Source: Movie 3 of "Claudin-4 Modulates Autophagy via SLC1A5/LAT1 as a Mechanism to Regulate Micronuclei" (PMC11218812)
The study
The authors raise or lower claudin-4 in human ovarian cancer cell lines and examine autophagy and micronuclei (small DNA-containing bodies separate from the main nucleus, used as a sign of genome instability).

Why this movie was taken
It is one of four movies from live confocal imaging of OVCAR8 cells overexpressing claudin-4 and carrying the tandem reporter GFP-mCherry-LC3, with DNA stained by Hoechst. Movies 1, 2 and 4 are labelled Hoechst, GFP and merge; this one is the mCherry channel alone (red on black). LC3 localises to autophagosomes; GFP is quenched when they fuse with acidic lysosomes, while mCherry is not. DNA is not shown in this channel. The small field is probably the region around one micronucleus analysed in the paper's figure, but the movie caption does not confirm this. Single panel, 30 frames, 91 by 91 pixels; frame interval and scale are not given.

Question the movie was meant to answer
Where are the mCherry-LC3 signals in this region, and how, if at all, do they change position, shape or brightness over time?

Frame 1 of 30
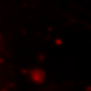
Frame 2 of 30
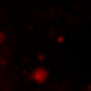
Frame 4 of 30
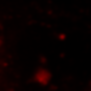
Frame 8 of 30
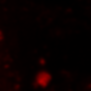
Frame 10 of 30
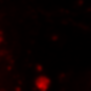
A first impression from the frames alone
MCherry fills the body in projection; no LC3 ring is seen around it. Frames: the signal extends through the body with an off-centre bright core, and no frame shows a bright rim around a darker centre, even when the outline is sharpest (frames 11-13, 25-26). Established: LC3 on the outer face of a 5 µm object should often appear as a ring in a confocal section near its middle, while reporter delivered inside a lysosome can fill the lumen. Inference: this favours luminal mCherry or a packed cluster of vesicles over a thin LC3 coat on a micronucleus, which the notes leave open. Poor axial resolution, a section grazing the top, or small pixels blurred by enlargement could hide a ring.

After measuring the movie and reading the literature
LC3 reporter fills one body, no ring seen
In one body, in one ovarian cancer cell, the red autophagy reporter fills the same 5-micrometre area as DNA dye in all 30 frames and shows no ring, which fits reporter inside a digestive compartment, but no test of acidity or depth was made, so a partial coat or packed vesicles remain possible.

What could not be tested comes first. There is no z-stack, lysosome marker, lamin stain or second body. Everything below concerns one body in one cell.

The first reader saw mCherry filling the large body, with no ring, and suggested luminal reporter or packed vesicles over a thin LC3 coat on a micronucleus.

The observation holds. The mCherry profile peaks at or within a pixel of the centre in 30 of 30 frames, and 0 of 540 diameters dips by more than 5%. The signal is not saturated. The test can see a ring: simulated shells 5-6 pixels in radius were nearly always found when cut within 1 µm of the middle with moderate axial blur. It also has limits. Shells cut 2 µm off-centre were mostly missed, as were the smallest ones at the blur measured from puncta. A coat carrying roughly 30-60% of the light would be invisible.

The companion movies help. Hoechst fills the same area. GFP is lower at the centre in 30 of 30 frames, and only frame 1 has any rim, in 3 of 8 sectors. A neutral coat facing the cytosol should be green as well as red. Red leakage does not explain the Hoechst: 0 of 17 small puncta detections carry it.

One measurement goes against a confident reading. The GFP hole is shallow, nearly absent in frame 1, and a sharp mid-section should be darker. The plane may be off-centre or blurred, which is when a ring would be missed. I therefore put reporter inside a compartment with DNA-stained material at about 60%, packed vesicles at 20% and a hidden shell at 15%. Location inside, acidity and digestion are inferred.

The source paper already plots the main fact. Fig. 2G shows a solid red disc and Fig. 2H one mCherry peak over Hoechst, yet the text reads this as an autophagosome 'appearing to enclose' the micronucleus. A single peak does not show a shell. Fig. 2F shows a ring or cap around another DAPI body, so rings were resolved elsewhere. Fig. 3 is too coarse to help.

The nearest paper, PMC10112964, shows micronuclei with LC3 in LysoTracker-stained bodies; PMC11581207 shows an LC3 reporter inside worm phagolysosomes. What is left is a narrow caution on one panel. The body's Hoechst also rises about four-fold, but focus and shape changed too, so I rate maturation at 13%.

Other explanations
1. Small red vesicles packed on or over the body, about 20%. For: puncta touch it (frames 1, 6, 13-18); mCherry is lumpy and does not copy Hoechst texture (correlation 0.01±0.27; above 0.3 in 5 frames, below -0.3 in 4). Against: compact outline following the Hoechst disc through the movie.
2. LC3 shell hidden by blur or an off-centre plane, about 15%. For: the injection failures and the shallow GFP hole. Against: no ring in any of 30 frames while body edge sharpness varied (slope 0.136-0.190), and no GFP rim in 29 of 30.
3. Dye-loaded or autofluorescent residual body with no micronucleus, a few per cent and overlapping with the main explanation. For: Hoechst only about 0.12-0.32 of the nucleus and rising. Against: 0 of 17 small mCherry puncta detections hold Hoechst.
4. Saturation or bleed-through, under 3%.

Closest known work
Nearest: PMC10112964 (passages opened). Micronuclei containing DNA, LC3 and LysoTracker in mouse fibroblasts, called autolysosomes. Same: LC3 with DNA in one body. Differs: acidity was tested there, not here; this is a live tandem-reporter record of one body in a human cancer cell.
PMC11581207 (opened): mCherry-LC3 orthologue (LGG-2) is weakly enriched inside C. elegans polar-body phagolysosomes after corpse membrane breakdown, independent of autophagosomes. Same: luminal reporter. Differs: engulfed corpse, worm.
PMC3967805 (opened): LC3 and LAMP1 adjacent to HeLa micronuclei. Differs: adjacent, not filling.
PMC7822940 (opened): LC3 on acidifying entotic vacuoles. Differs: whole engulfed cells.
PMC5596573, PMC4207750, PMC13399571: search openings only.
Left as new: only the 30-frame measurement that this body has no visible ring, and that the paper's word 'enclose' is not shown by its single-peaked scan.

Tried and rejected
Bleed-through: 0 of 17 puncta detections; in the earlier hand-picked set one of 11 fits (frame 26, 14 vs 7 counts) was above its surroundings, near another Hoechst-positive structure. Saturation: none. Strict exclusion of an LC3 coat: rejected. mCherry copying Hoechst texture: no consistent correlation. Hoechst dips in frames 1, 22 and 23 (44%, 28% and 17% of diameters): frame 1 is faint and the nucleus enters the crop, so not treated as a ring, but not resolved. Failed: main-versus-merge pixel comparison; focus-Hoechst correlation, undefined because of missing values. A second-nucleus Hoechst ring was a weak positive control: seen in frame 22, not in frames 18 or 20 with my fixed centre.

